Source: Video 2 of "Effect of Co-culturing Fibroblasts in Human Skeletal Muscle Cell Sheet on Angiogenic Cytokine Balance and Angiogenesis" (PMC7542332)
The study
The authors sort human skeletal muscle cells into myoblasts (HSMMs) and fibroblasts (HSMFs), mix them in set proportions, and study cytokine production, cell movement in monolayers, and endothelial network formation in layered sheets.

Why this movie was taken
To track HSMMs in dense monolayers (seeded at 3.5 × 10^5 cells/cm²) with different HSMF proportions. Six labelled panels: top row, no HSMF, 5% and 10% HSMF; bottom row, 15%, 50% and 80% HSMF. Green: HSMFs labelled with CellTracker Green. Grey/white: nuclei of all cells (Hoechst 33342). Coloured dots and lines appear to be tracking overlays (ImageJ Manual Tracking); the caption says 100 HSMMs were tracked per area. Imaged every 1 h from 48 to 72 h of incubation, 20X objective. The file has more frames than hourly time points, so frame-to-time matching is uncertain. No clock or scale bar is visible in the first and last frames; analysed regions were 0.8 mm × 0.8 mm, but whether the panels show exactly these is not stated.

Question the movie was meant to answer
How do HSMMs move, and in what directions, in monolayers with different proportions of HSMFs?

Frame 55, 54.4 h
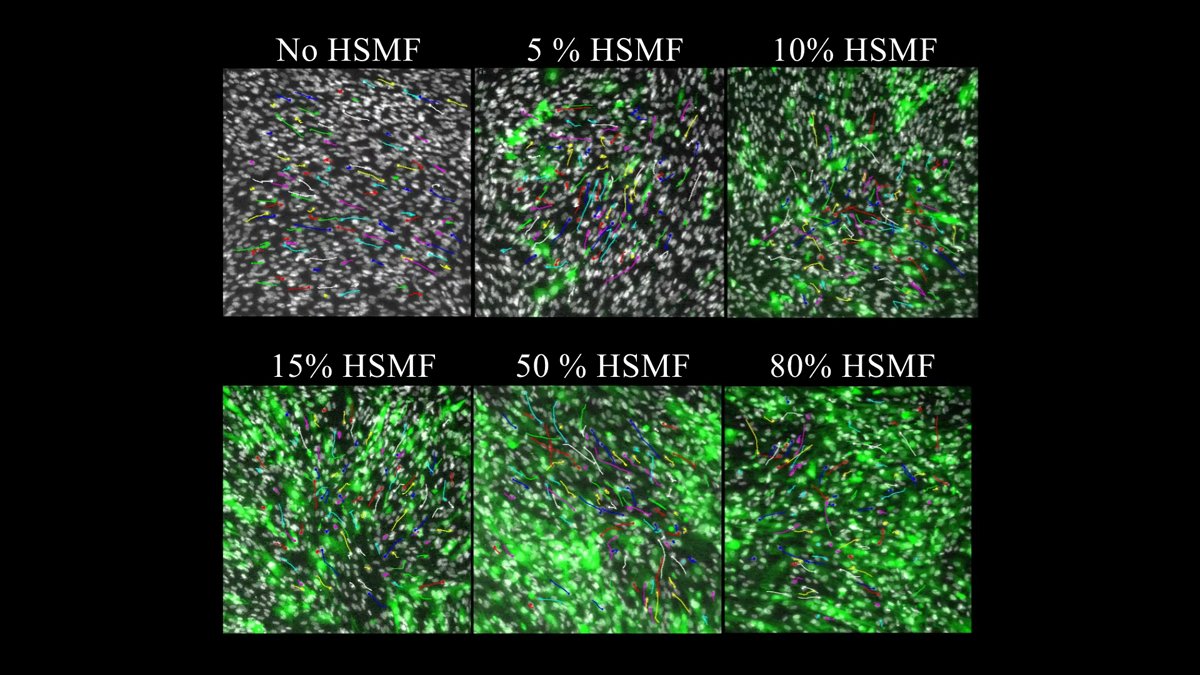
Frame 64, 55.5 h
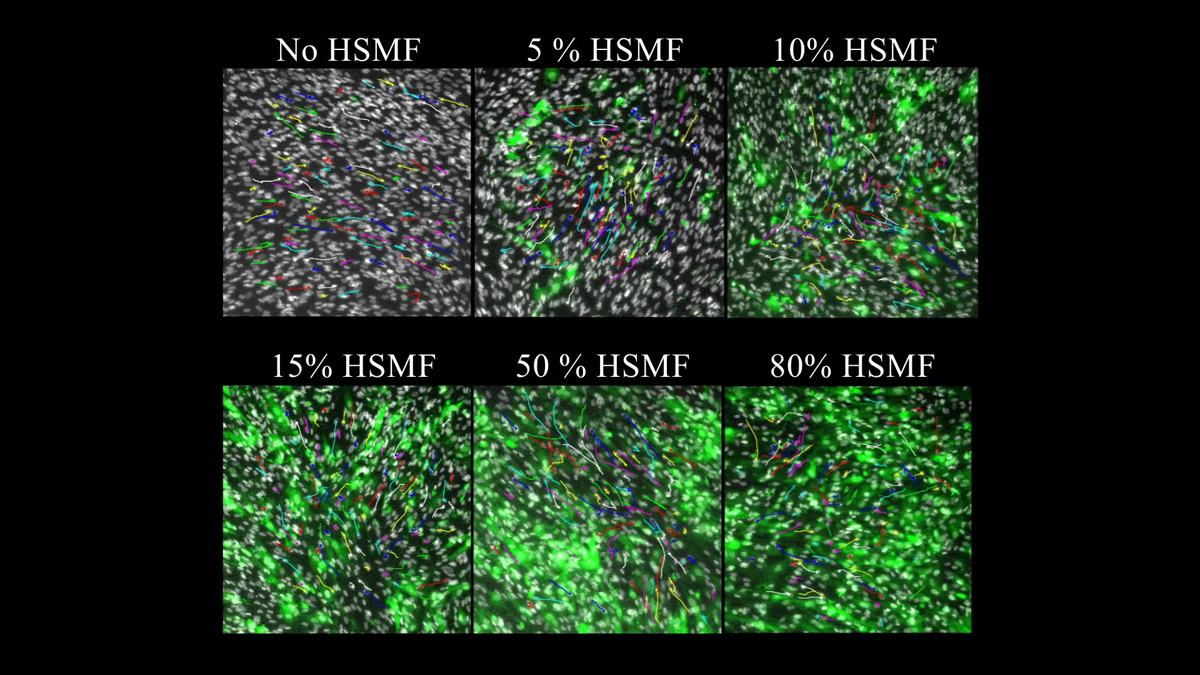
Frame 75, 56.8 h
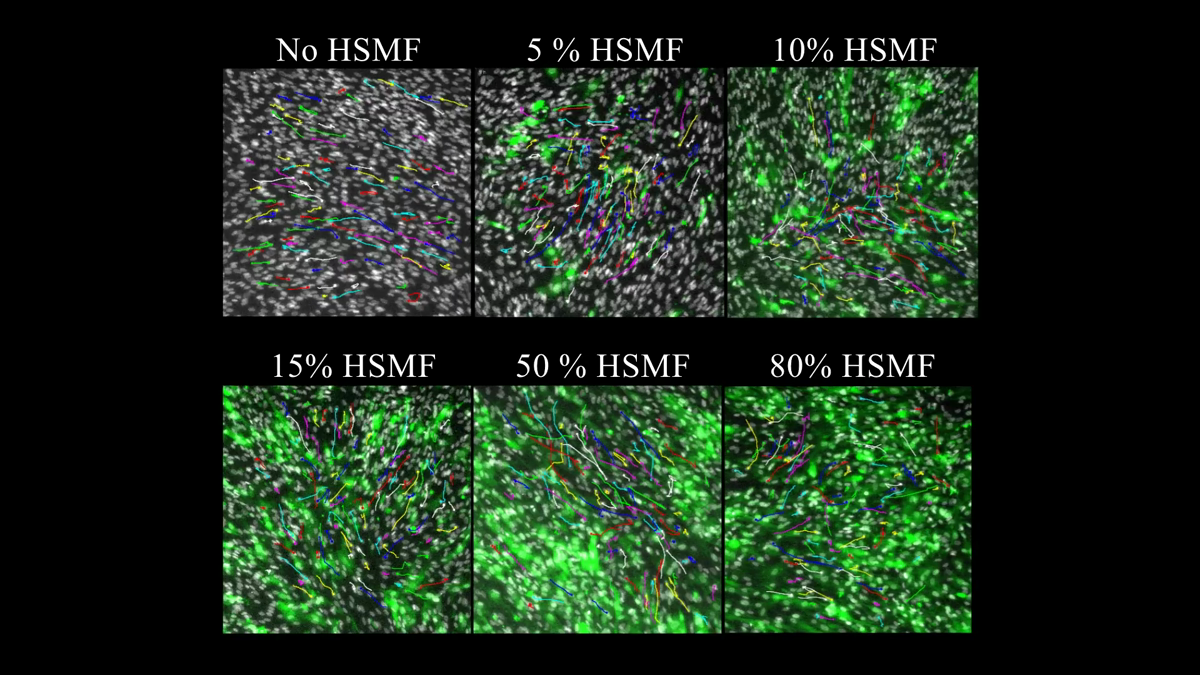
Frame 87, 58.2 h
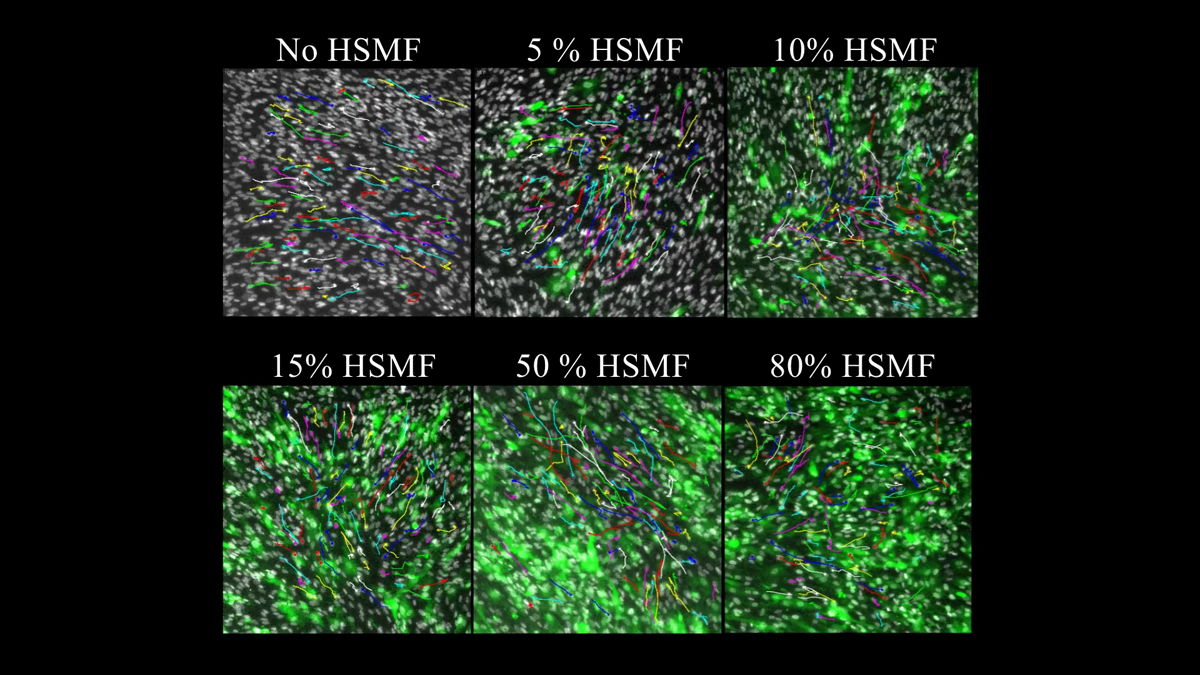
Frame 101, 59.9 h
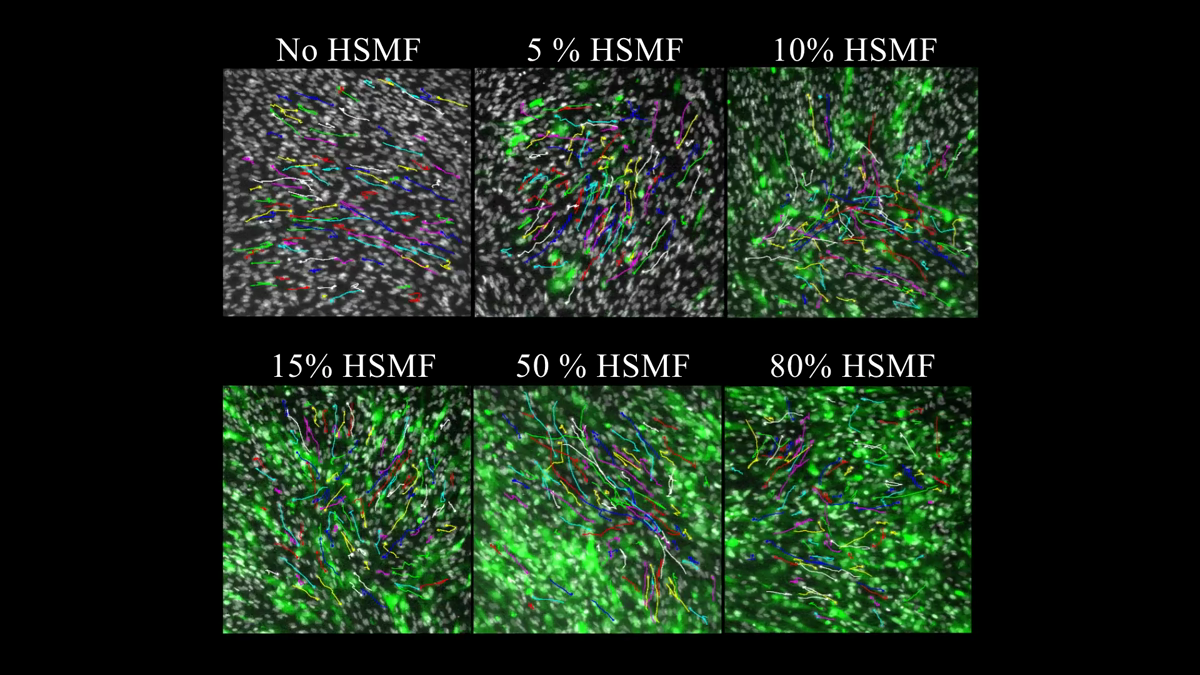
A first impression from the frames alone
A myoblast turns, circles for hours, then leaves backward along the same axis with no fibroblast nearby. Frames: the track hooks at about 55 h and curls into a near-closed loop that gains no distance until about 61 h. From about 63 h it leaves along the shared shallow slant, back past its start, over several updates and then slows. Known: nematic alignment sets an axis without a head or tail. Inference: neighbours fix the line of travel, while front-rear polarity is set by the cell and can be lost and rebuilt after hours of confinement. The persistent exit argues against a brief passive push. It is one clear cell, but it shows that looping and reversal need no HSMF.

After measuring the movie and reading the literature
Muscle cells often reverse; this loop is doubtful
One tracked muscle cell appears to loop and leave backward, but about half of the tracked muscle cells in the same field (34 of 66) also reverse, and the turn of this loop is one sideways jump that lands where another nucleus had been lying.

First, what could not be shown: that one nucleus was followed through the turn. The painted label hides it, and the tests available speak against a clean loop.

The track is there as drawn. In the panel without added fibroblasts a red-labelled myoblast drifts right by 38 um, steps to a lower row at 55 h, shuttles along that row until 62 h, then leaves left, ending 103 um beyond its start. Drift is at most 0.4 px per hour.

It is not exceptional. Of 66 clean coloured tracks in the same panel, 34 reverse by at least 20 um and 26 by at least 30 um. Removing tracks with large vertical steps leaves 25 of 49 and 19 of 49. I drew synthetic tracks into the same images: the method wrongly called 6 of 71 one-way tracks reversing and found 70 of 71 true ones. A dwell of about seven hours followed by an exit the opposite way, a rule this cell passes, is met by 7 of 66 others. Movie 1's fibroblast-free area also shows reversals (27 of 44, noisier). Panels with fibroblasts show similar rates, with no clear trend. So reversal needs no added fibroblasts, as the first reader said, but it is the habit of this sheet.

The loop rests on one hourly step of 23 um, 19 um of it sideways; 1 of 1518 other steps was comparable. It lands where another nucleus already lay at 53 and 54 h, while an unlabelled nucleus stands ahead of the old heading. A nucleus turned across the axis under the label at 54 h favours a true turn instead. I put swapped identity at about even.

Carriage by neighbours is unlikely: tracked cells above and left go the other way. Texture above and below leans weakly with the cell, far less than it moves. Polarity, and its loss and rebuilding, are untested: only nuclei are seen, hourly. The field is not proved fibroblast-free, since sorted myoblasts held 1.6%. The exit is about 17 degrees off the local axis.

The paper calls pure myoblast motion 'unidirectional' while plotting tracks both ways; its angle folds opposite directions together. I found no reversal count in its text, figures or supplement that show this experiment. The nearest known result is back-and-forth motion of dense neural progenitors; myoblasts following orientation lines and repolarising cells on lanes are related. What remains is a reversal count for one human myoblast field.

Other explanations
1. True turning with loss and rebuilding of polarity (about 0.35 for this cell). For: nucleus across the axis; 3 reversals; sustained exit; 7 of 66 others dwell and leave the opposite way. Against: outlier step. No polarity or membrane marker; 1 h sampling; untested.
2. Carriage by neighbours (about 0.1). Against: the green track above and white track to the left move right during the exit; window shifts over 61-70 h sum to -9 (above), -5 (below), +11 (left), +1 (right) px against about -35 for this cell. For: two of the four sums lean the same way, and real correlations are modest (0.21-0.85), although 200 of 200 injected shifts were recovered. Brief shoving within an hour stays possible.
3. Collision-triggered reversal: cannot tell, only nuclei are visible.
4. Unlabelled fibroblast (0.05-0.1): sorted myoblasts held 1.6% TE-7 cells, about 36 per field (inference), so 'no fibroblast nearby' is unproved.
5. Division at 55 h: a bright nuclear cluster appears at (420,304-306); no mitotic figure is resolved.
6. Tracker error as the source of the reversal rate: too small, 6 of 71. Errors by the authors' own clicking cannot be tested.
7. Drift: excluded.

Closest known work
Nearest: PMC11923915 (passages opened): dense neural progenitors go back and forth without head or tail, reversing every 1-2 h. Same: axis-bound reversal in an aligned dense sheet. Differs: cell type, confinement, time sampling.
PMC10019763 (passages opened): C2C12 sheet as active nematic, cells moving along the orientation lines. Differs: no single-cell reversal count in the passages read.
PMC7153896 (passages opened): cancer cells on microlanes stop, repolarise, go back (about 100 min). Differs: isolated cells, artificial ends.
PMC9626447 (not opened; abstract): endothelial cells on lines, 'running' and 'undecided' modes.
Left as new: a reversal count in one human myoblast field, similar with and without added fibroblasts.

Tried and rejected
A first tracker stuck on thick trails and gave reversal rates of 24% (No HSMF) and 11% (Movie 1) at 20 um; the Movie 1 output disagreed with the overlay, so it was discarded. The signed-difference tracker matched the Movie 2 overlay by eye and passed the synthetic test, but white tracks and the target were not in its set. Automatic target positions after 62 h failed and were replaced. Nuclear maxima (553-671) are merged, so spacing is an upper estimate. Movie 1 is less safe: 44 of 72 tracks clean, 11 of 528 steps with large vertical jumps. The idea that fibroblasts raise reversal was checked: 20 um rates by own axis are 35/66 (0%), 30/51 (5%), 14/31 (10%), 42/65 (15%), 28/48 (50%), 24/40 (80%); no clear trend. The synthetic control used No-HSMF images only, so green in the other panels makes their rates less safe.

